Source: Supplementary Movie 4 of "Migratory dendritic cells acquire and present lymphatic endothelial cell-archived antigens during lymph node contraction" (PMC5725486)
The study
The authors vaccinate or infect mice and ask how antigen kept for weeks by lymphatic endothelial cells in lymph nodes becomes available to dendritic cells and CD8+ T cells. Methods include flow cytometry, bone marrow chimeras and multi-photon imaging.

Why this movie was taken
It is part of the imaging of transferred cells in explanted popliteal lymph nodes. Host mice (proxtom, tdTomato in lymphatic endothelial cells) received fluorescent ovalbumin plus poly(I:C) and anti-CD40. Bone marrow-derived dendritic cells from actin-CFP mice (blue) were injected into the footpad one day before imaging. White cells are labelled, transferred naive OT1 T cells, specific for an ovalbumin peptide; their dye and transfer time are not stated for this movie. The description places the field in the centre of the node. Single panel; only blue and white are evident in the frames seen. Stacks of 39-42 planes, 3 µm apart, were taken every minute for 30 min, at 35.5-37 °C. Scale bar 30 µm; no clock is printed.

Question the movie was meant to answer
How do the transferred T cells and dendritic cells behave, and how are they positioned relative to each other over time?

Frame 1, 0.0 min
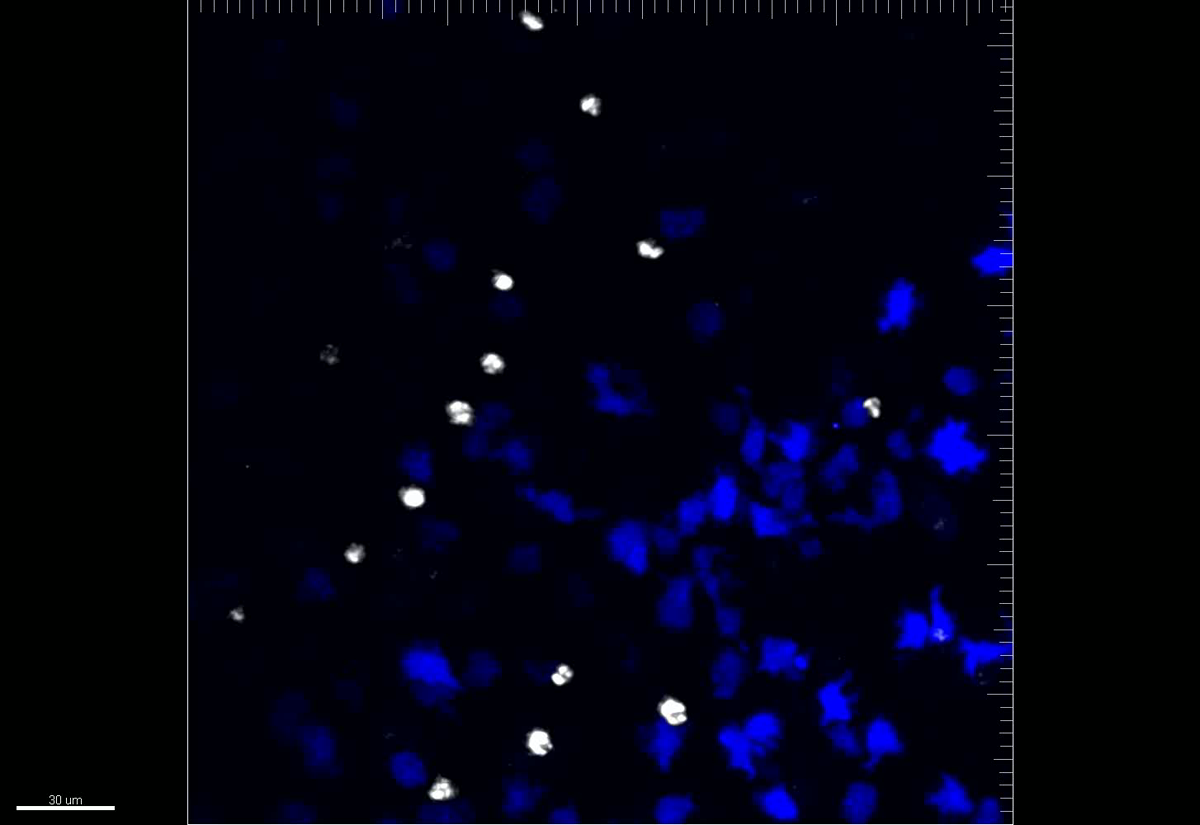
This explanted lymph node contains the two partners of CD8+ T cell priming. Dendritic cells (DCs) normally enter from the tissue through afferent lymph, crawl into the T cell zone and spread processes that display peptide on MHC class I. Naive T cells crawl quickly along the stromal network, touching many DCs briefly, and slow or stop when their receptor finds its peptide. Here the CFP+ DCs came from the footpad a day earlier, and the OT1 cells recognise an ovalbumin peptide. The host's lymphatic endothelium should hold ovalbumin from the earlier vaccination, though neither is visible here. The movie can test whether incoming DCs hold OT1 cells, as they might if they had acquired that antigen.

The DCs have already reached the node and gathered densely on one side of the field, many irregular or with short processes, as expected of migratory DCs; fainter ones may simply lie deeper. The OT1 cells, compact and roughly 7–8 µm across, are sparse and lie mostly outside the densest cluster. A few abut DCs and one weak T cell signal overlaps a DC, but in a projected stack these may be separated in depth. One frame cannot distinguish passing neighbours from antigen-dependent contacts; persistence will be more telling.

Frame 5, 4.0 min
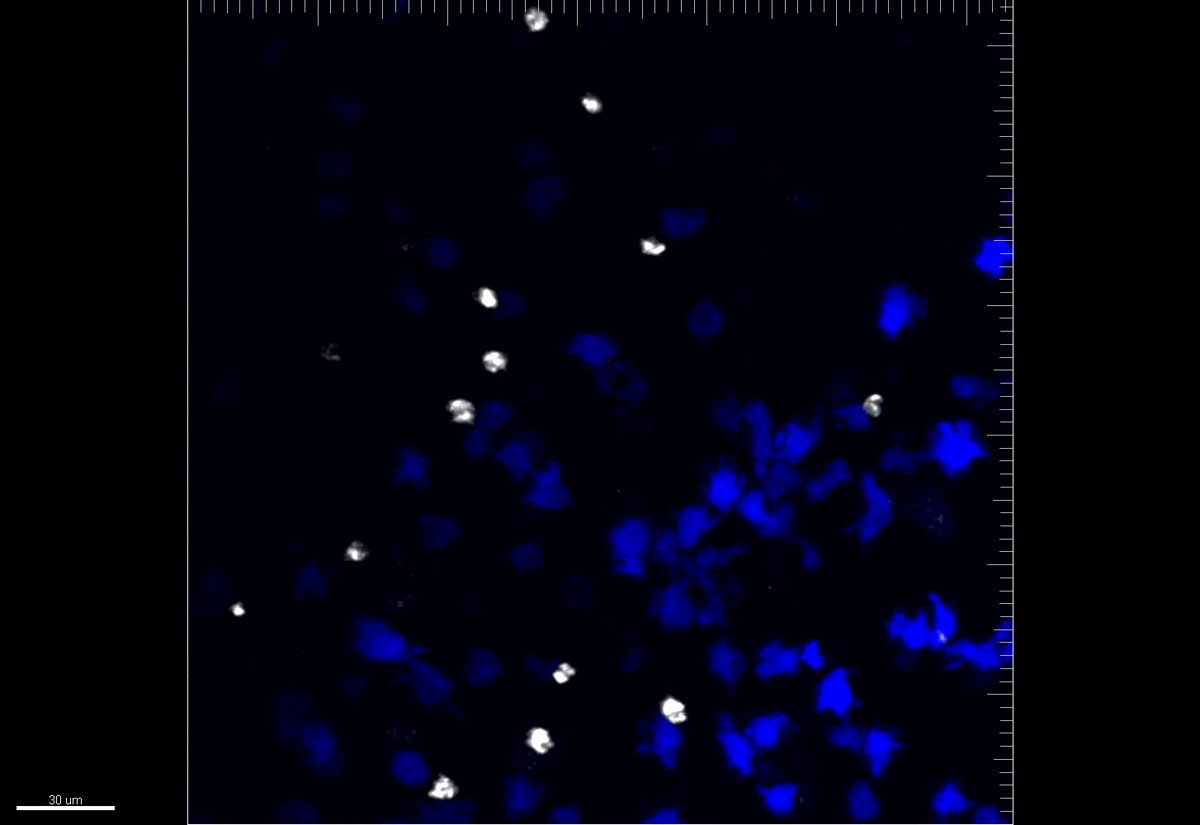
The DCs are actively crawling and probing, while most OT1 cells are nearly arrested. One DC left of the main cluster travelled about 15 µm, a second crept away from a fainter neighbour, and an elongated one drew itself into a compact, pointed shape. Within the cluster, DCs extend and retract processes but mostly hold position. This remodelling, presumably actin-driven, shows that the explant is alive.

Most OT1 cells shifted by no more than about 1.5 µm in four minutes, part of it shared drift, whereas T cells crawling in the paracortex average more than 10 µm per minute (PMC4865483). One moved roughly 7 µm around a faint DC. Another dimmed over two minutes and vanished near a DC, probably by leaving the imaged depth.

Five still T cells stayed within about 2 µm of a CFP+ cell throughout, two beside bright DCs and three beside fainter ones, compatible with stable contacts. But that is about as many as their scatter among so many DCs would give by chance, and the T cells without a CFP+ neighbour are equally still. Proximity alone does not explain the arrest: unlabelled host DCs could be presenting ovalbumin, or the T cells could be poorly motile.

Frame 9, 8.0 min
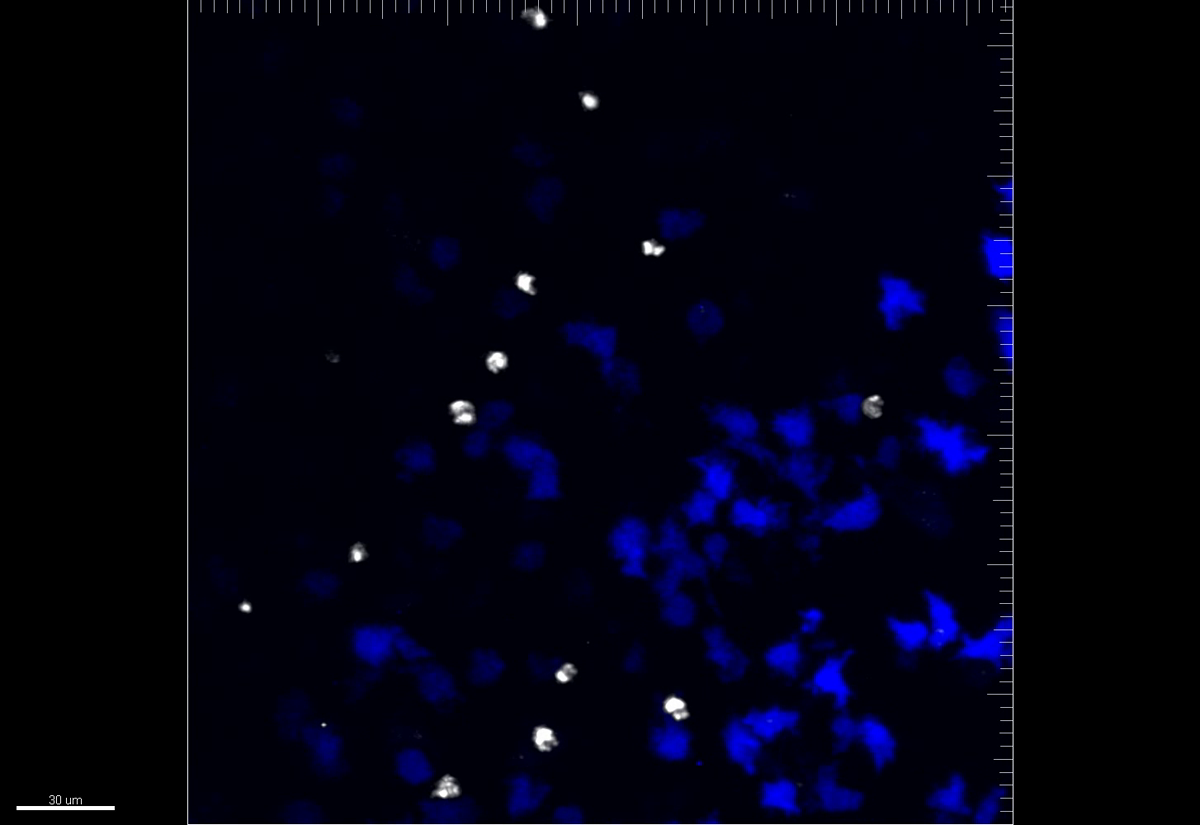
The explant clearly still permits T cell crawling, because one OT1 cell broke loose while its neighbours stayed put. This cell, the one that had rounded a faint DC earlier, slipped past that DC and travelled about 13 µm in all, about half of it in a single minute. That weakens a general failure of motility as the reason for the others' arrest, though individual T cells may still be unhealthy.

The five still OT1 cells beside DCs have now held their places for eight minutes. Beneath one of the two with bright partners, the DC drew its spiky outline into a rounder body without losing its neighbour, as might happen in an adhesive contact. T cells without a visible CFP+ partner remain just as still.

Within the cluster, one DC withdrew a long arm while extending sideways, swinging its axis by almost a right angle. The weak T cell signal still overlaps its DC as that cell reshapes. It is smaller than a whole OT1 cell, so it may be engulfed T cell material, or a cell only partly within the imaged depth.

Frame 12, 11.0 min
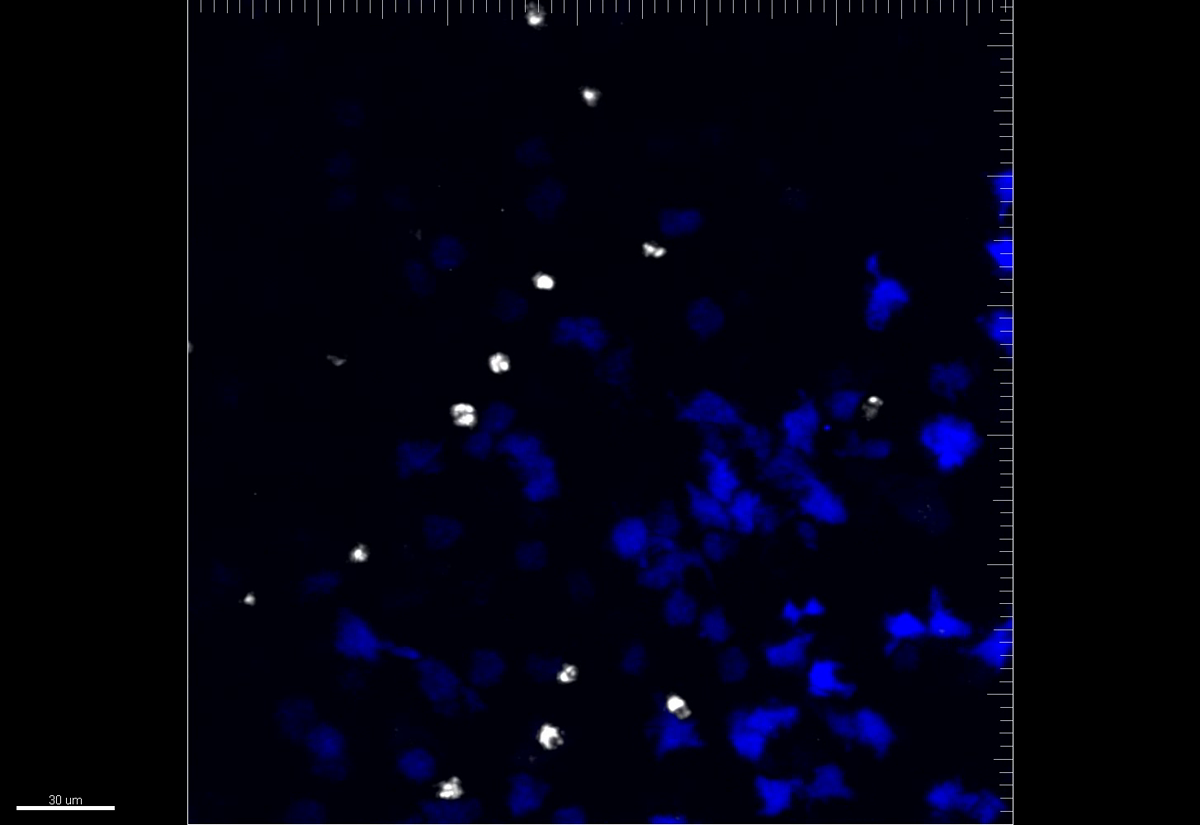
The DCs keep searching while most OT1 cells stay put, so the DCs are supplying most of the movement. One bright DC crept about 10 µm into the cluster and stretched out along a fainter DC. Left of the cluster, another advanced about 5 µm while drawing out a thin process toward the fainter DC behind it, which may be a trailing uropod or a maintained contact.

The OT1 cell that had broken loose is still crawling, but now at only about 2 µm per minute, and has become smoothly oval. It has no obvious bright DC partner, so an unseen host cell or an ordinary pause could be slowing it.

The two OT1 cells beside bright DCs have both held position for 11 minutes. One DC re-extended processes away from its T cell, leaving its apex at the contact, which supports adhesion. The other T cell dimmed to a bright cap, perhaps tilting, bleaching or shifting in depth. Its DC stayed near, but a gap of about 1 µm opened between them, so that contact looks looser.

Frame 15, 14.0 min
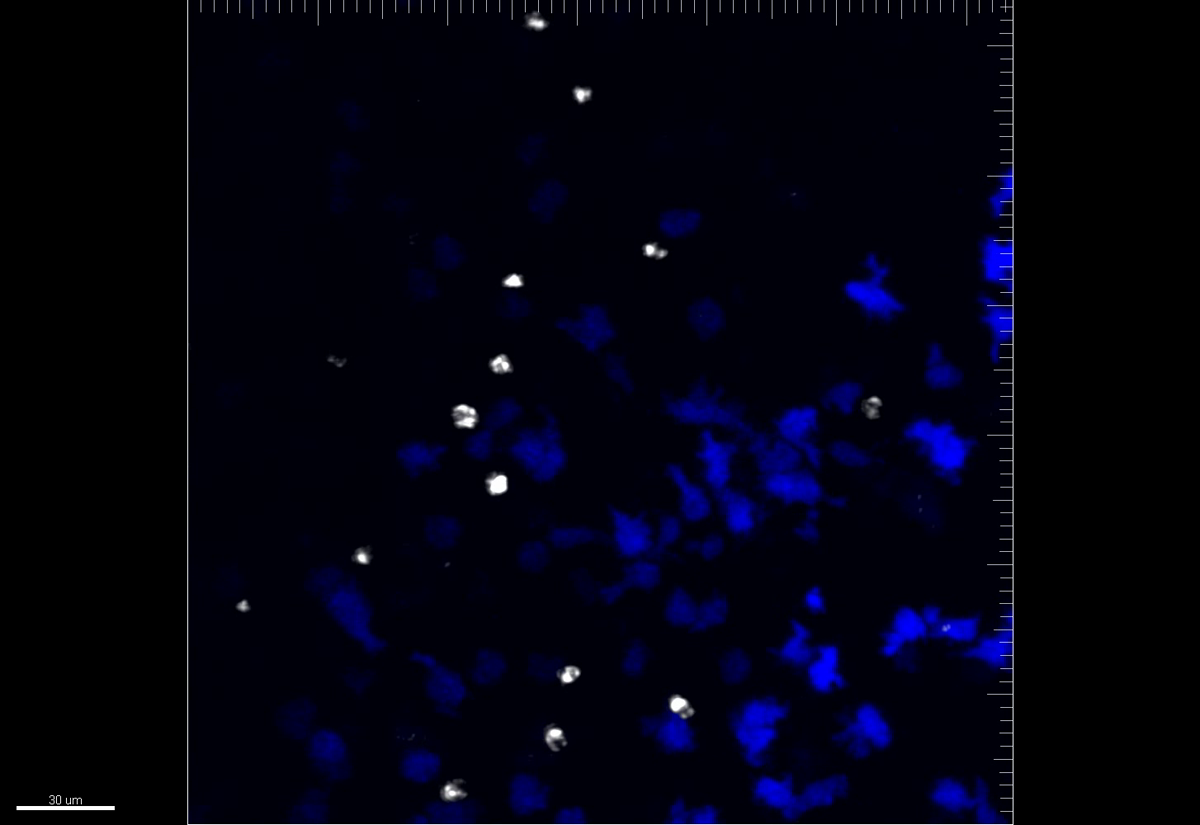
The OT1 population is switching between pause and movement, so its arrest is not permanent. The previously loose cell barely moved for a minute, edged about 2 µm in the next, flattened, then crawled about 7 µm in the third. That stop-and-go pattern fits a pause or brief scan rather than lasting capture. A bright OT1 cell also appeared within one minute close to a DC left of the main cluster. No lateral path explains it, so it probably crawled in from outside the imaged depth; whether it stays will show if it engages.

The two OT1 cells beside bright DCs held on. One regained its full outline from a bright cap, so the change of shape was probably a tilt or depth shift. Its dye signal stayed at about half its starting level, as in several other still T cells; CFP is fading too, so bleaching probably contributes.

The DC left of the cluster advanced about 8 µm and withdrew the process bridging to its fainter neighbour, which favours a trailing uropod over a lasting contact. Cluster DCs kept extending new arms.

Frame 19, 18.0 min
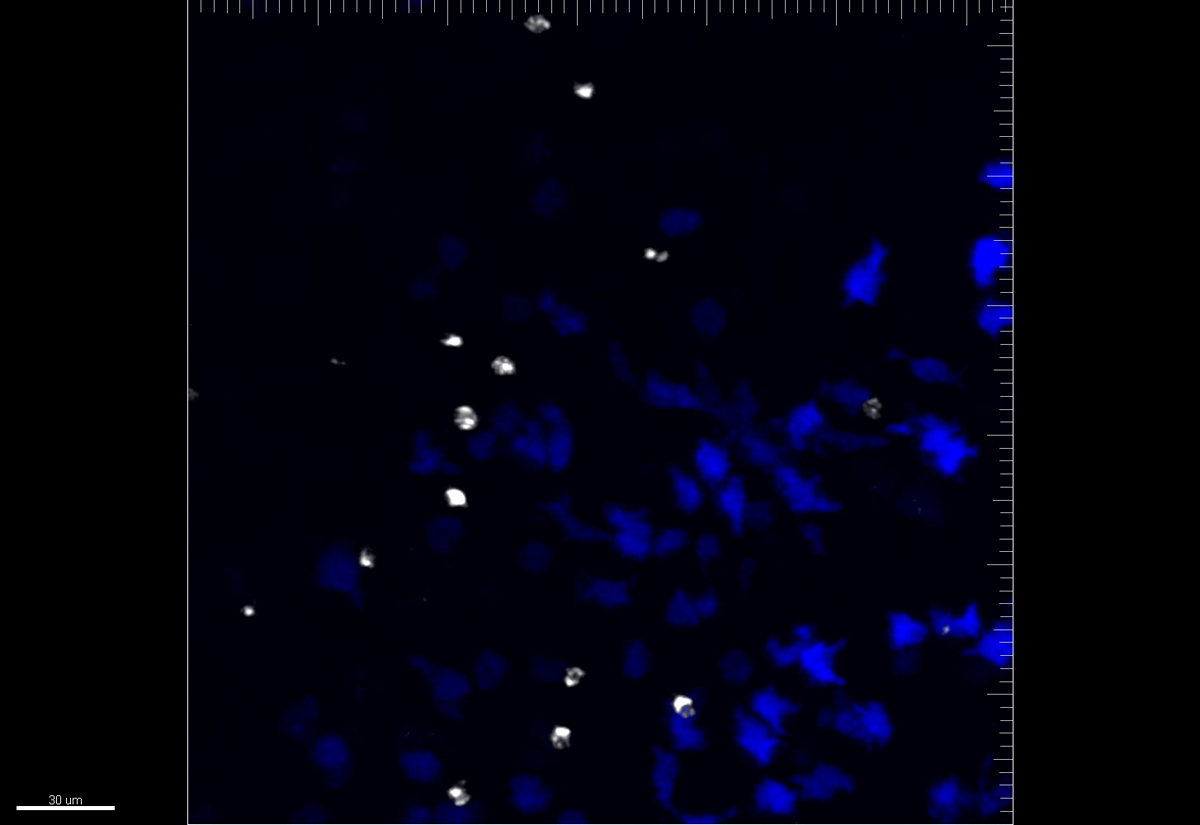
Two OT1 cells are now crawling at close to naive T cell speed while the rest remain arrested. The cell that had been pausing set off steadily, covering about 26 µm in four minutes at 6–8 µm per minute. The bright newcomer did not engage the DC it appeared beside. It curved past a stationary T cell and away, slowing from about 7 to 4–5 µm per minute, so that encounter was probably a brief scan. Most other OT1 cells shifted together by only 1–2 µm, which looks like tissue drift, so their own movement is nearly nil.

One OT1 cell still sits on its DC even as that DC changes shape, which continues to favour adhesion. Elsewhere, DCs create the proximity: an elongated DC drew its body up into a rounder form beside a still T cell, and a faint DC stretched toward another. Neither T cell moved to meet it.

The weak T cell signal held its place while the DC overlapping it drew its body several micrometres aside, leaving the signal at the DC's trailing margin. That weakens the idea of engulfed cargo, which should travel with the cell.

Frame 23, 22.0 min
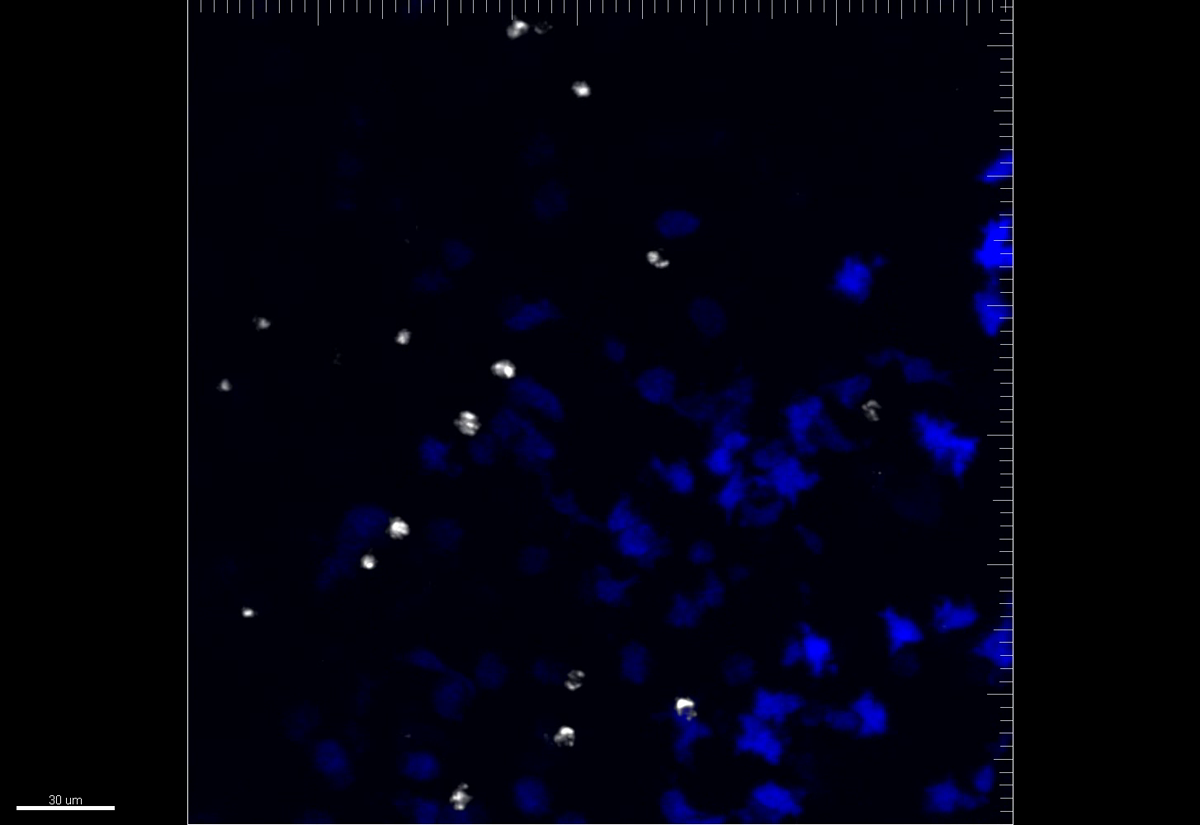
The OT1 population now shows two clear behaviours in the same tissue: four cells crawl while most of the others stay arrested. A T cell entered from the side away from the DC cluster and sped up from about 7–8 to 10 µm per minute, within the naive T cell range, while another came in at roughly 3 µm per minute. A third slowed to about 2 µm per minute, then picked up again.

The brightest T cell, the newcomer seen earlier, crawled about 20 µm net and now abuts the faint DC that already has a still T cell beside it. That DC stretched past its resident and toward the arrival, so both partners closed the gap. This could begin a contact, but depth is uncertain.

The long-held T cell kept its place while its DC branched beneath it, which still favours adhesion. Cluster DCs rearranged into a ring around an unlabelled gap, perhaps occupied by a host cell.

The DC that had overlapped the weak T cell signal withdrew, and by 19–20 min the signal lay outside its main body before nearly vanishing. It was therefore not simply cargo carried by that DC. A stationary remnant or a T cell largely below the imaged depth fits better, though shed material is possible.

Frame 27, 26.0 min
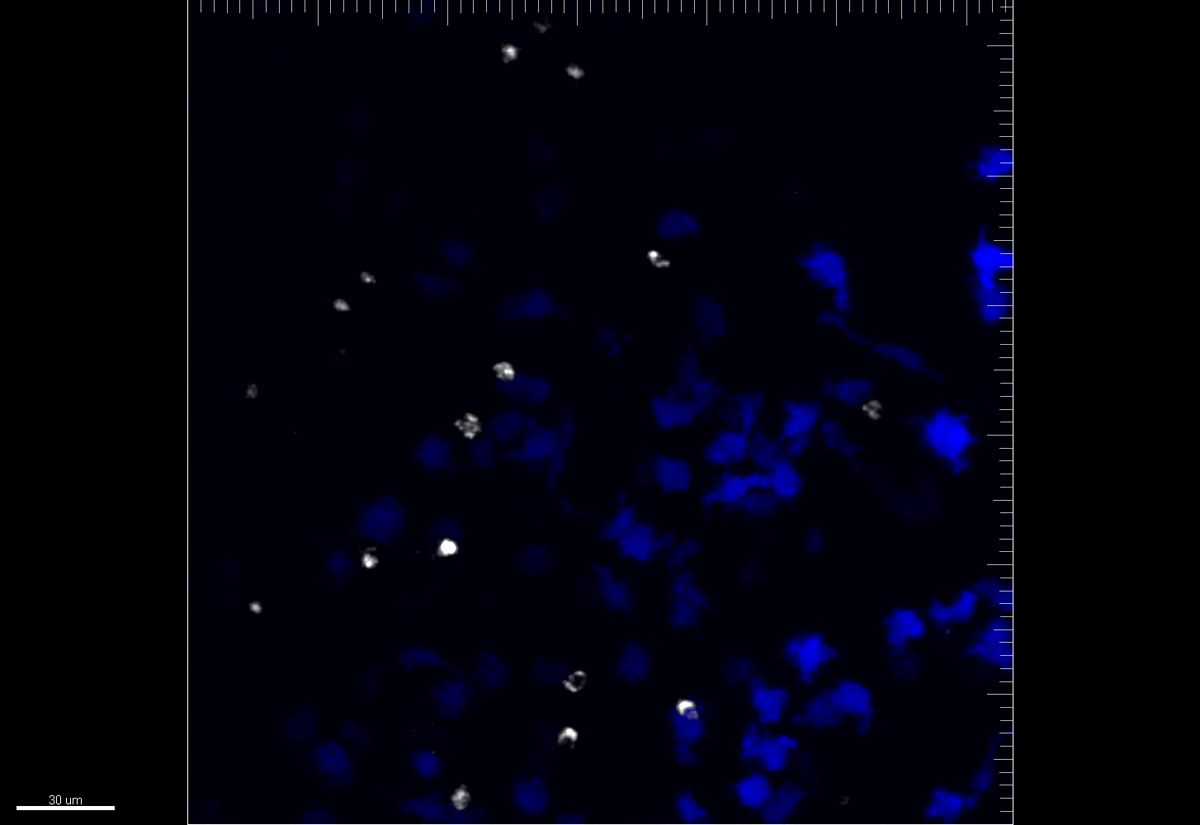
The OT1 cells that move are still searching rather than being captured. The bright arrival did not settle on the faint DC: it turned toward the still T cell, came up against it by 23 minutes, then reversed and left, covering about 16 µm in the last two minutes and brushing another faint DC on the way. The brief stop fits scanning, and the first DC meanwhile drew up into a rounder body. On the side away from the cluster, a crawling T cell and another that had been pausing both accelerated to about 9 µm per minute and converged to roughly 12 µm apart with no CFP+ DC between them, perhaps along shared stroma.

Arrest is reversible. An OT1 cell at the field's edge, nearly still for the first 20 minutes, has pulled away from a dim, ring-like T cell signal that stayed behind and is now crawling at about 5 µm per minute.

The long-held OT1 cell has stayed on its reshaping DC for 26 minutes, still the best case for stable adhesion.

The DCs are probing each other too. One crept about 9 µm trailing a process, while a deeper or dimmer DC extended a thin arm almost to it. The ring of cluster DCs opened within about a minute, so it was probably a chance arrangement rather than cells wrapped around a partner.

